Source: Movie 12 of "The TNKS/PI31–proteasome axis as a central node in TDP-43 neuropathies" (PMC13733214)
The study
The authors use cell lines and primary neurons from wild-type mice and from mice expressing the ALS-linked mutant TDP-43-A315T. They ask how TDP-43 and the enzyme tankyrase (TNKS), which modifies the proteasome regulator PI31, relate to proteasome activity and to proteasome movement in axons.

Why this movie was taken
It is one of four movies of the wild-type, drug-treated group; other groups are wild-type with DMSO and mutant with DMSO or drug. Primary motor neurons from E12.5 non-transgenic mouse spinal cord were given 2 µM XAV939, a TNKS inhibitor, for 15 h, then 1 µM MV151 for 1 h, and imaged live at day 6 in culture. MV151 (red) is a fluorescent probe that binds the catalytic subunits of active 20S proteasomes. Single panel. Thin coloured lines appear to be particle tracks added in Imaris; their colour code is not stated. Methods give 0.5 s per frame; the printed clock runs 0:00 to 3:00, apparently min:s. Scale bar 10 µm.

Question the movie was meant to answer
Do labelled proteasomes move along axons of a wild-type motor neuron treated with a TNKS inhibitor, and if so in which direction, how fast and how far?

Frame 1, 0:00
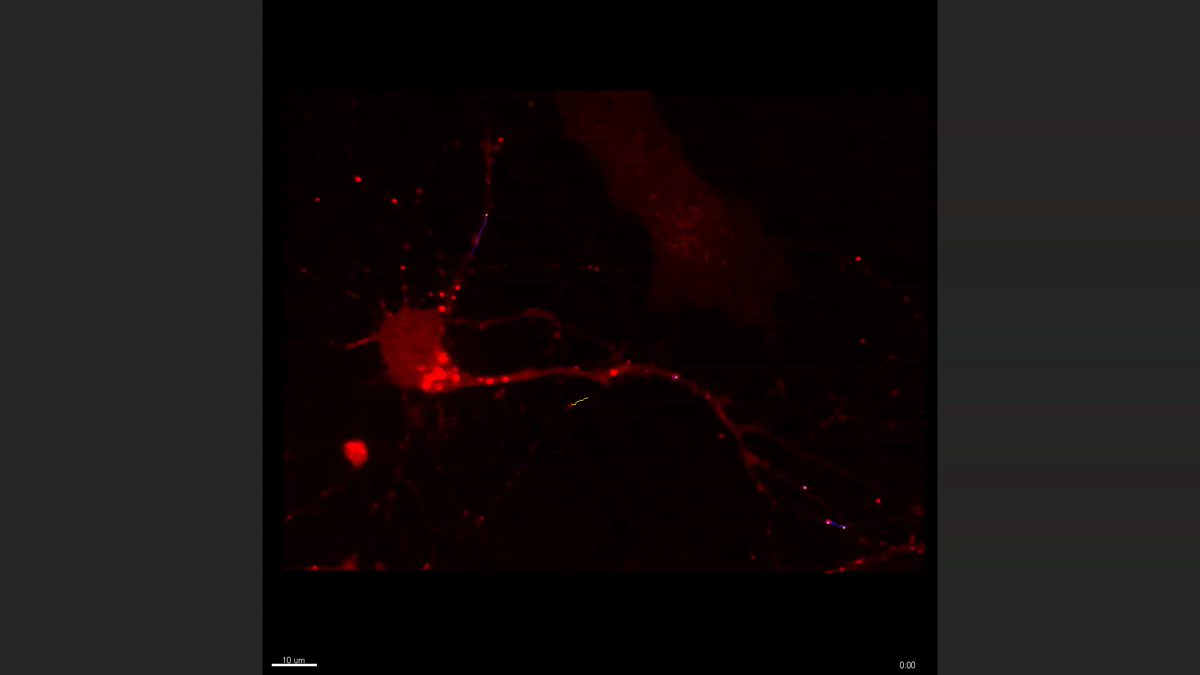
A cultured spinal motor neuron distributes its proteasomes between the soma, where most proteins are made, and long processes that need protein turnover far from it. In other work, motors carry proteasomes along microtubules in both directions, kinesins outward and dynein back, and PI31 acts as an adaptor linking them to dynein light chain. TNKS ADP-ribosylates PI31, which in other systems weakens its grip on the 20S core and favours 26S assembly. Blocking TNKS with XAV939 might therefore leave more PI31 on the core, available for transport, and the movie tests whether proteasomes move under that condition.

At the start, MV151 fills the roughly 15 µm soma diffusely and marks a dense cluster at the base of the thickest process, which runs and branches for over 100 µm. Discrete puncta line this and thinner neurites. Each is probably a group of proteasomes or proteasomes on a vesicle, though probe trapped in lysosomes could look similar, especially in the bright cluster. The thick process may be the axon, but no marker confirms it. A broad, flat, dimmer neighbour is probably non-neuronal. Tracks are overlaid on only a few puncta, and one frame cannot yet show their motion.

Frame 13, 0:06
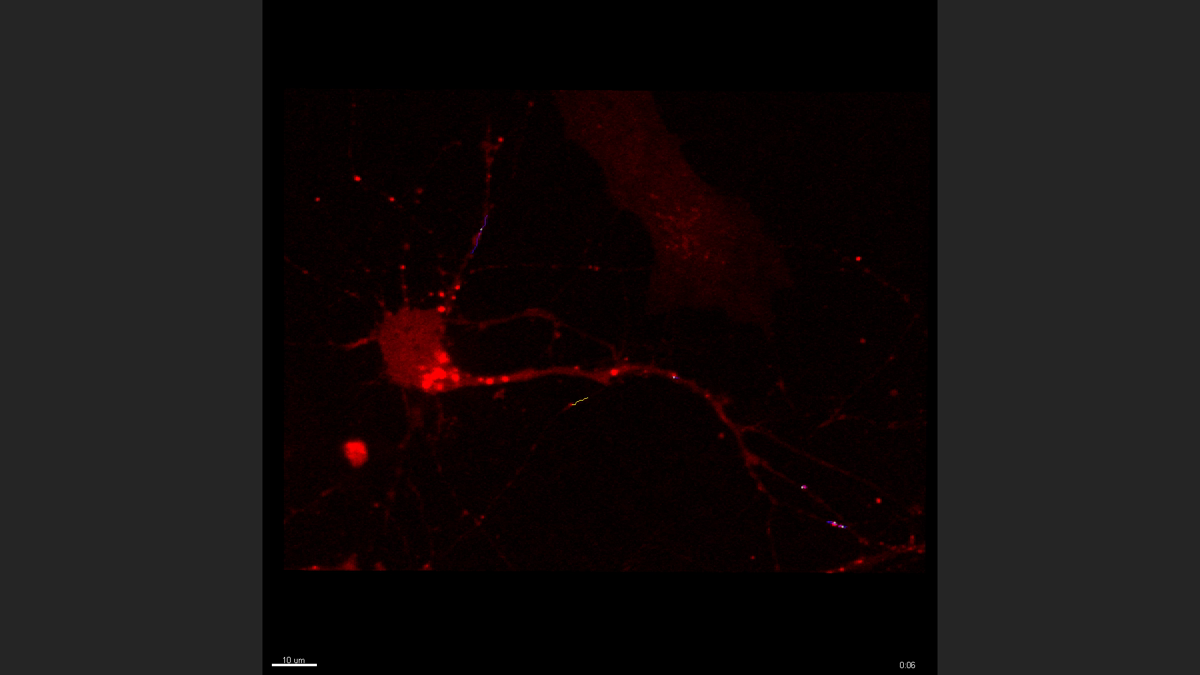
A proteasome-bearing particle is probably moving steadily toward the soma in the thinner process that leaves the cell body away from the thick one. Its track mark covers roughly 3 µm in 6 s, about 0.5 µm/s, with successive positions all advancing the same way along the neurite. That persistence and speed fit motor transport along microtubules better than diffusion. The run rests on the mark, though: no MV151 spot brighter than the process itself travels with it, so the cargo must be small or dim. If this process is an axon, dynein is the likely motor; if it is a dendrite, its mixed microtubule polarity would allow a kinesin too.

In a distal branch of the thick process, a brighter tracked punctum plainly shifts a little over 1 µm away from the soma, mostly after the first 2 s, narrowing the gap to its fainter neighbour. Most other puncta, including the dense cluster at the process base, hold position, perhaps anchored or between runs. So motility persists under XAV939, but this neuron alone cannot show whether the drug changed it.

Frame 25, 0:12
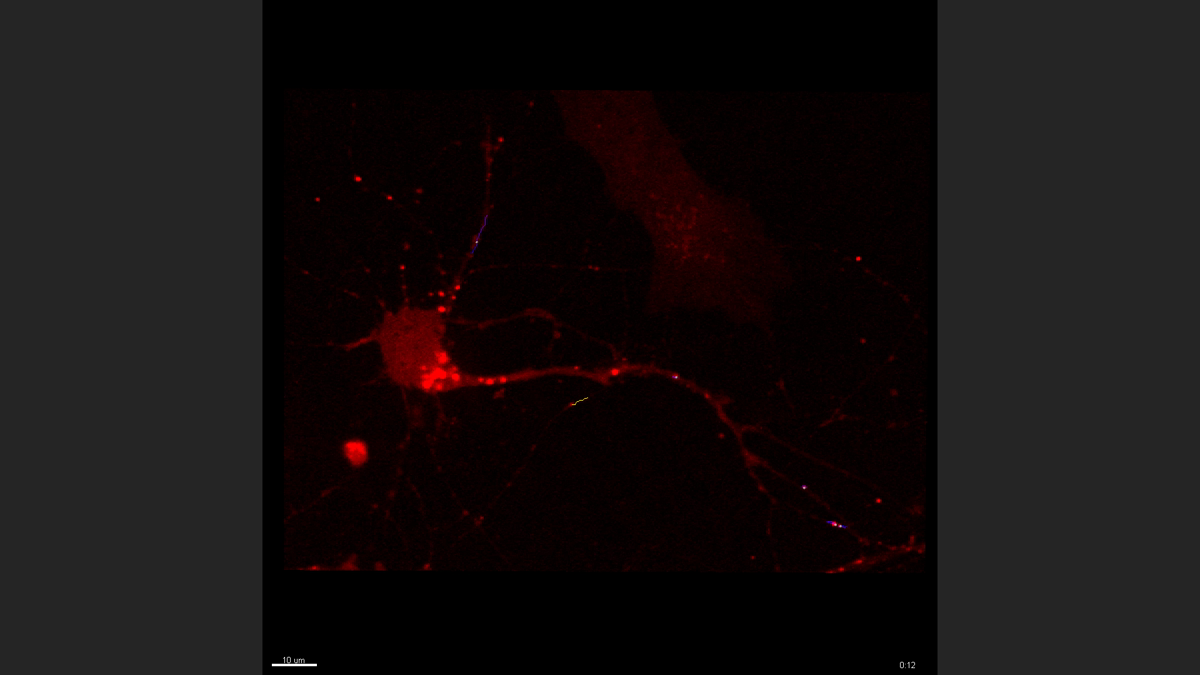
The tracked particle in the thinner process is still marked as running toward the soma, adding about 3 µm for a total near 6 µm in 12 s. Its average speed stays close to 0.5 µm/s and no reversal is seen, though it advances very little between about 0:07 and 0:08. A short hesitation followed by travel in the same direction is what a cargo would do if its motors briefly stalled or met an obstacle and then re-engaged. No distinct MV151 spot can yet be seen moving under the mark, which limits how much weight this run can carry.

The other tracked particles do not make comparable runs. The one in the thick process slips back and forth by less than 1 µm, and the distal pair changes spacing only slightly, so the outward shift noted there has not become a sustained run. An untracked punctum in an outlying fine neurite slips about 1 µm away from the soma by 0:09 and then holds. Soma and basal cluster keep their pattern, so most labelled proteasomes are probably tethered, confined or between runs.

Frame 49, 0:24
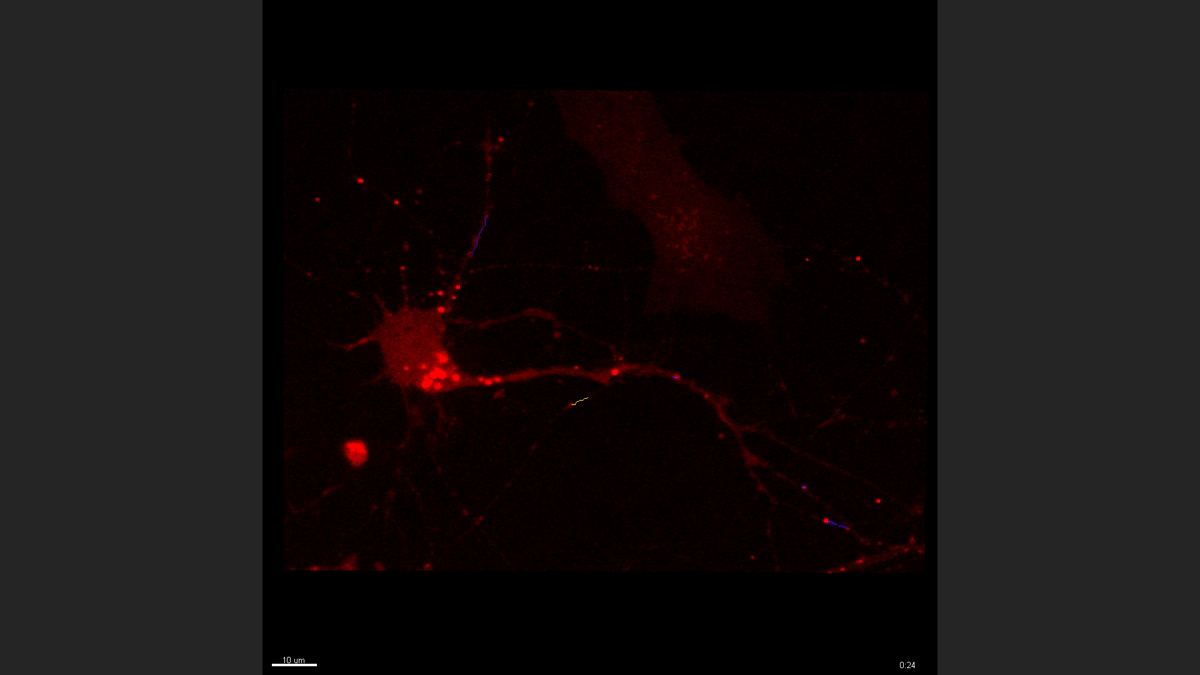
A bright proteasome-bearing particle in a distal branch turns back toward the soma, covering about 2 µm between 0:15 and 0:24 and so undoing its earlier outward shift. Its fainter neighbour stays where it began, so the two have moved apart again rather than merged, and the fixed neighbour shows that the branch itself did not slide. A cargo held between opposing motors, or on a loose tether, would shuttle like this.

The marked run in the thinner process advances about another 2 to 3 µm and ends near 0:18, a total of about 9 µm without a reversal. No MV151 spot is left standing out at its end point, so arrival at the soma is not shown.

Movement toward the soma also appears elsewhere. The outer punctum of a pair near the base of the thick process drifts about 1.3 µm inward, and two untracked puncta in the outlying fine neurite shift the same way by about 0.6 and 1.8 µm. These unequal displacements suggest separate cargo motion. The bright basal cluster and most other puncta remain in place.

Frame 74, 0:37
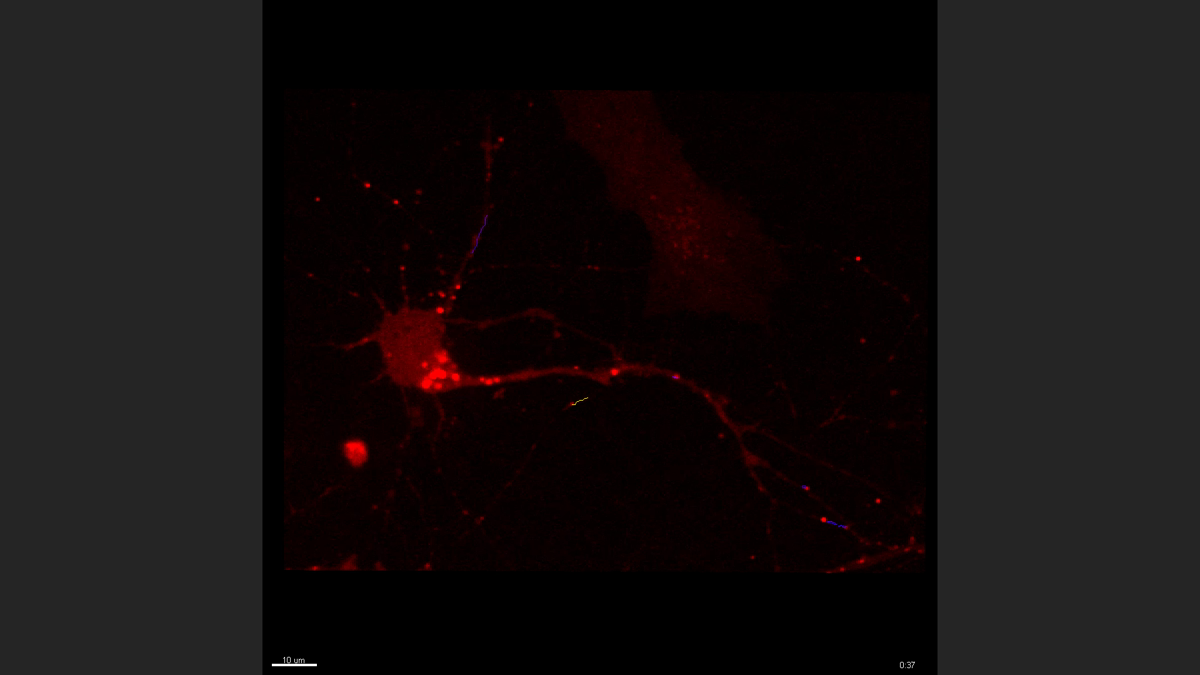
Motion shifts to particles outside the tracked set. In the fine neurite beyond the soma, a bright punctum drifts by up to about 1 µm away from its neighbour until about 0:30, then reverses and moves more than 2 µm toward it by 0:37. The neighbour barely moves, which makes neurite movement less likely here and suggests one cargo switching direction, through opposing motors or a release and re-engagement. This neurite heads toward the soma, but its origin is unresolved, so I would not call the run anterograde or retrograde.

Inside the soma, a small punctum that came into view at about 0:22, some 3 to 4 µm from the basal cluster, travels roughly 4 to 5 µm farther from it, mostly after 0:26. Where it came from is not seen; it probably rose into focus. The near-steady travel is probably motor-driven too, though a lysosome carrying probe would look the same.

The bright tracked distal punctum settles, creeping under 1 µm toward the soma, and its fainter partner still sits farther out where it began. The thick process remains largely static, so these movements add little evidence for axonal transport.

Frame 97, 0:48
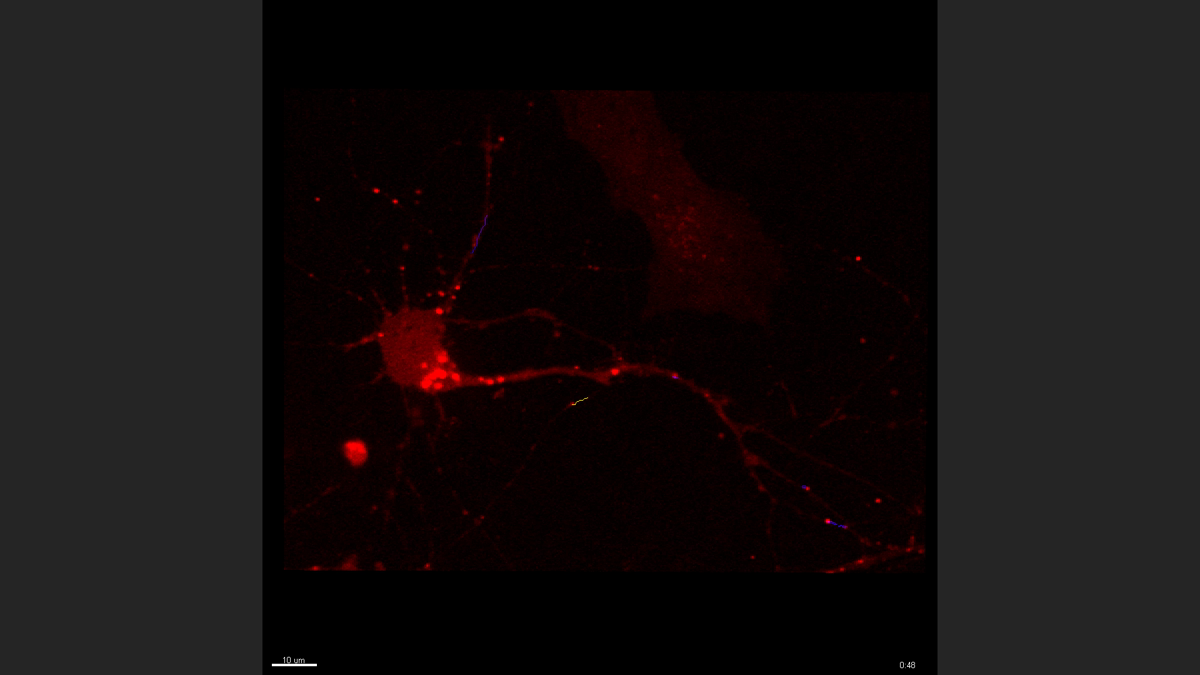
One proteasome-bearing particle keeps travelling in the fine neurite beyond the soma. It advances about 2.2 µm toward its nearly fixed neighbour at a fairly even 0.2 µm/s, in the same direction as after its earlier reversal. That persistence favours motor-driven movement over diffusion, though at a slow pace that suggests drag or brief motor detachments.

Inside the soma, the small punctum crosses another 4 to 5 µm, fastest in the first 2 s, and reaches the margin near a short neurite on the side opposite the basal cluster. It has not been seen to enter that neurite, and it could still be a lysosome carrying probe.

After 0:44, the outer punctum of the pair near the base of the thick process reverses its earlier inward drift and moves nearly 1 µm away from the soma, while its partner stays put. The bright distal punctum also shifts about 1 µm outward. These may be short anterograde steps if this is the axon, but neither is yet a sustained run. Most other puncta hold position.

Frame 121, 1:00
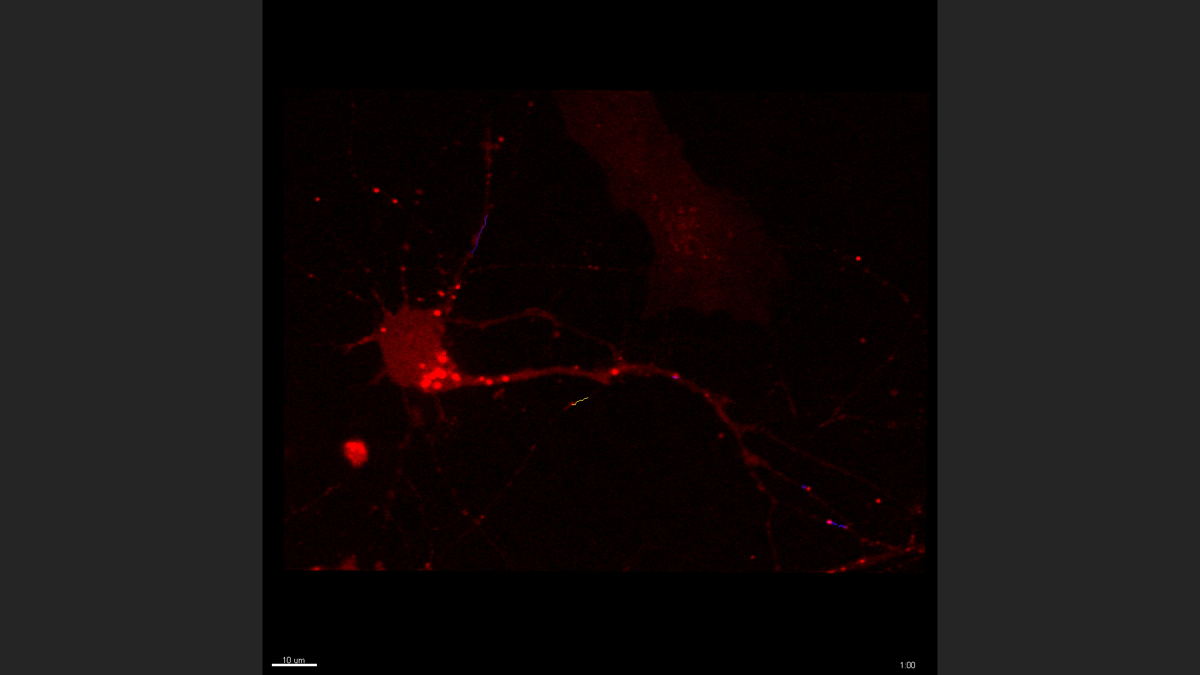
Two proteasome-bearing particles finish short outward steps and then stop or turn back. The one near the base of the thick process gains about another 1 µm, mostly between 0:50 and 0:52, then halts, while the punctum just behind it stays fixed. The neighbour's stillness argues against stretch or drift of the process. Its outward travel, just under 2 µm, only brings it back to where it started the movie, so it looks like shuttling about a home position by opposing motors or a loose tether rather than anterograde transport.

The bright distal particle behaves the same way: it adds about 1 µm outward by 0:54, then slips back about 0.6 µm by 1:00, while its fainter partner farther out keeps its place.

Inside the soma, the punctum that crossed to the far margin does not enter the short neurite. It turns and shifts a little over 1 µm along the margin by about 0:54, then stays there, as expected of a vesicle changing tracks or being held in the cortex. The previously moving particle in the outlying fine neurite is now nearly still. Transport under XAV939 remains intermittent in this neuron.

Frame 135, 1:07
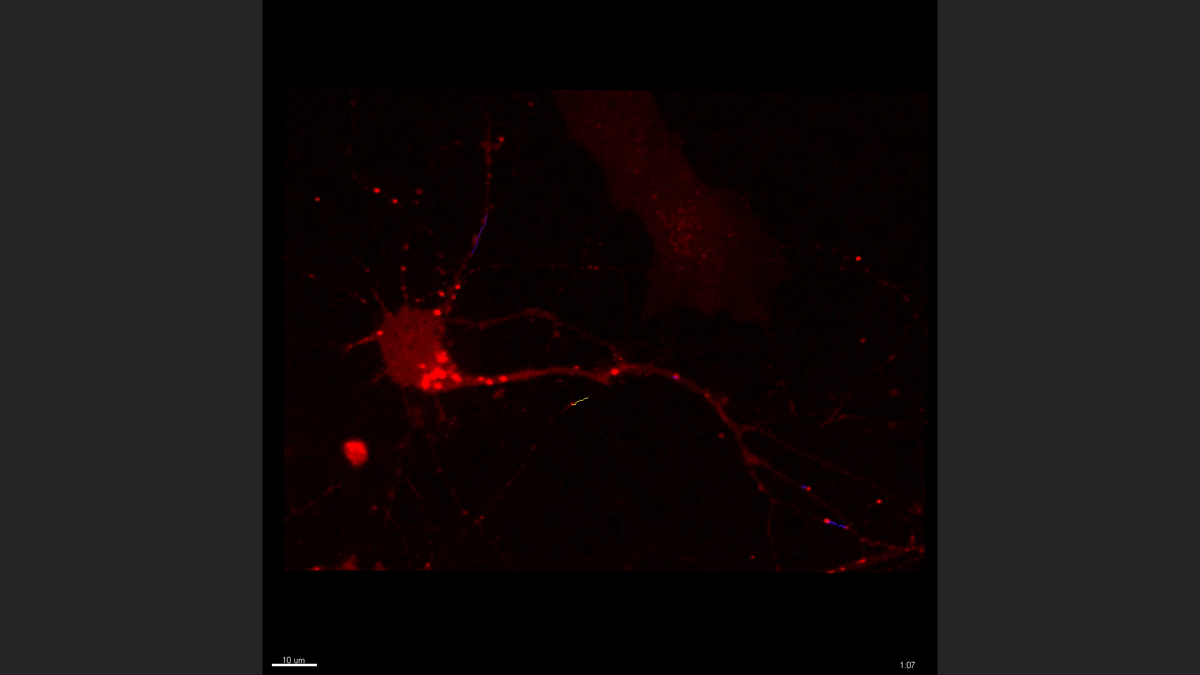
Most labelled proteasomes stay paused in this interval, and the few particles that move take only sub-micrometre steps. The distal tracked punctum ends roughly 0.6 µm nearer the soma. The outer particle at the base of the thick process, which had stepped outward and stopped, slips back about 0.5 µm between 1:03 and 1:06 while the puncta behind it hold still. Giving up part of its gain fits a cargo that is loosely tethered or held between opposing motors, and it weakens the idea that its outward step had begun anterograde transport. Confined diffusion would also explain shifts this small.

Inside the soma, the punctum at the far margin shifts just under 1 µm, mostly by 1:03, to the mouth of a short neurite, then stops. It is positioned where it could enter, but has not been seen to do so.

The particle in the outlying fine neurite remains still beside its neighbour. No sustained run, and so no transport speed, can be read from these 7 s.

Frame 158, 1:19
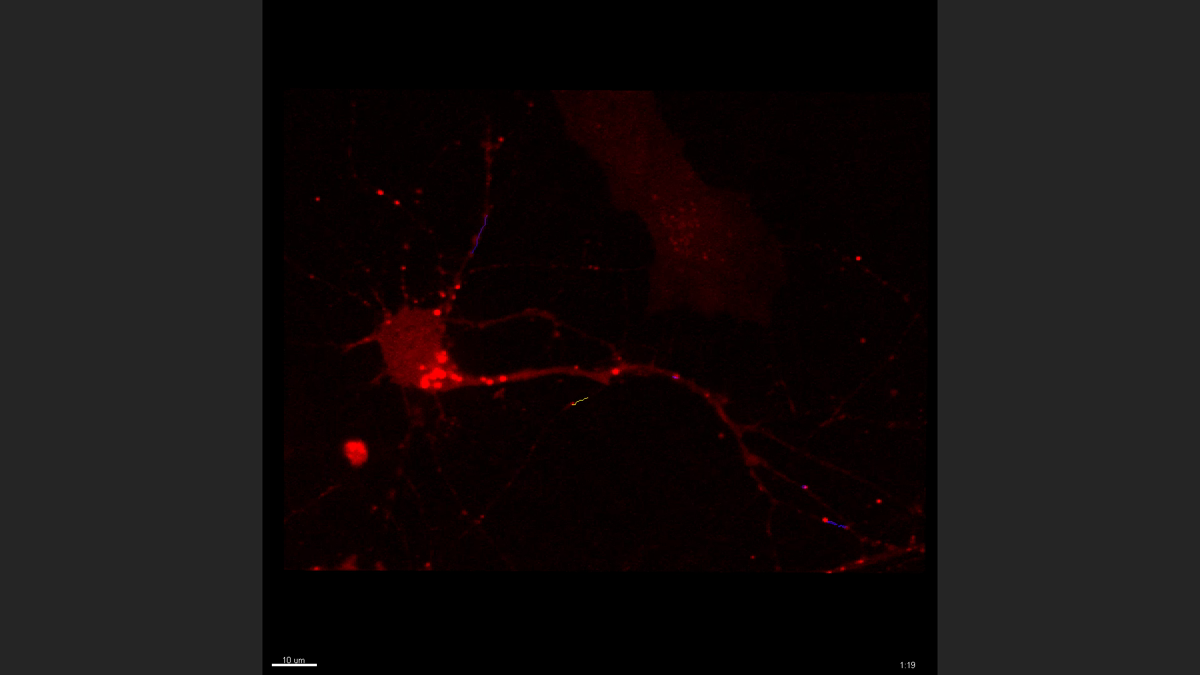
The soma punctum waiting at the mouth of the short neurite turns back along the cell margin instead of entering. It holds its place until about 1:15, then covers roughly 3 µm in 3 s, about 1 µm/s, and dims as it stops farther along the margin at 1:19. Its passage can be followed from second to second, so this is one particle. A long pause followed by a fast, one-way shift suggests release from a tether or re-engagement of a motor on a track skirting the soma. The dimming could reflect a focus change.

The previously mobile particle in the outlying fine neurite also resumes after 1:15, moving nearly 1 µm closer to its neighbour, which itself creeps about 0.5 µm the same way. That is too short to separate a motor step from local diffusion.

Two distal puncta, which lie in separate branches of the thick process, both shift slightly toward the soma, by under 1 µm, too little to count as transport. The particles at the base of the thick process stay put, adding no evidence of axonal transport.

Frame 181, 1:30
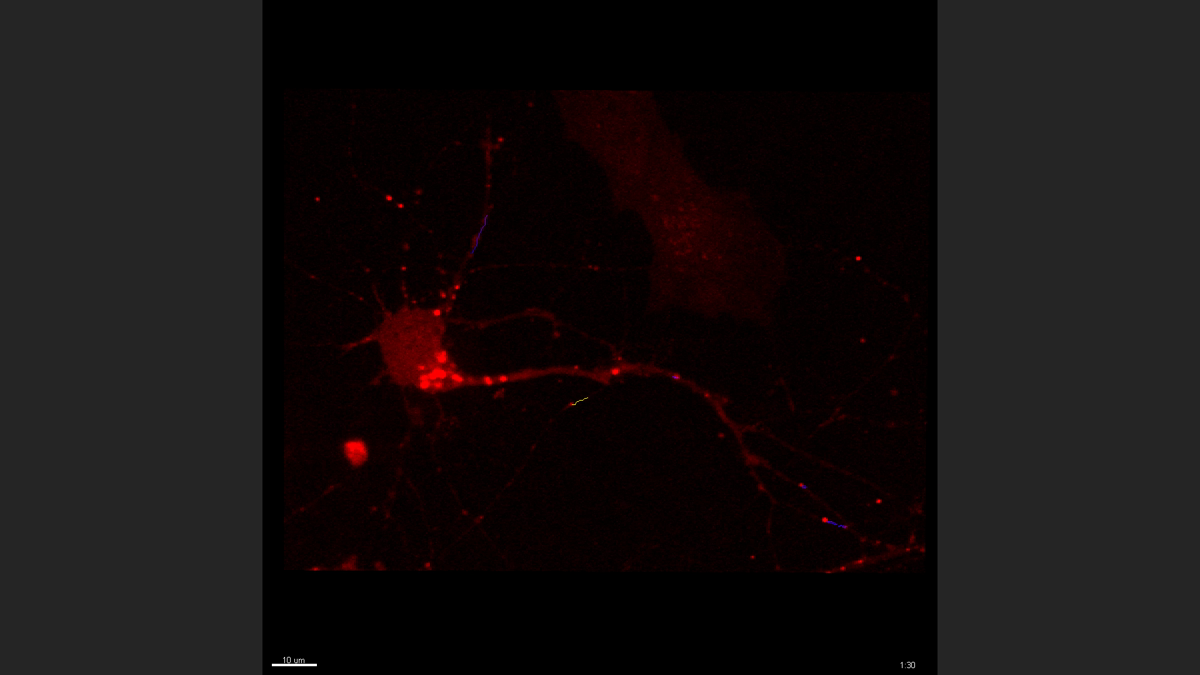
The proteasome-bearing particle in the outlying fine neurite continues its halting run toward its neighbour and the soma, covering about 2.3 µm in 11 s. It moves fastest up to 1:21, nearly pauses around 1:24 to 1:26, then advances again. The neighbour is no longer a fixed reference: it creeps about 1 µm the same way. A third punctum farther along the same neurite stays put, so the neurite is probably not sliding and both cargoes are being carried. The gap closes from roughly 4.3 to 2.9 µm, so slow, intermittent motor transport remains the best reading.

The inner distal punctum starts to move toward the soma near 1:28, gaining about 1 µm by 1:30, while the bright punctum in the neighbouring branch holds still. The punctum at the soma margin is no longer distinguishable, leaving its fate unknown. The basal cluster and the particles along the thick process stay put, so that process again shows no sustained proteasome transport.

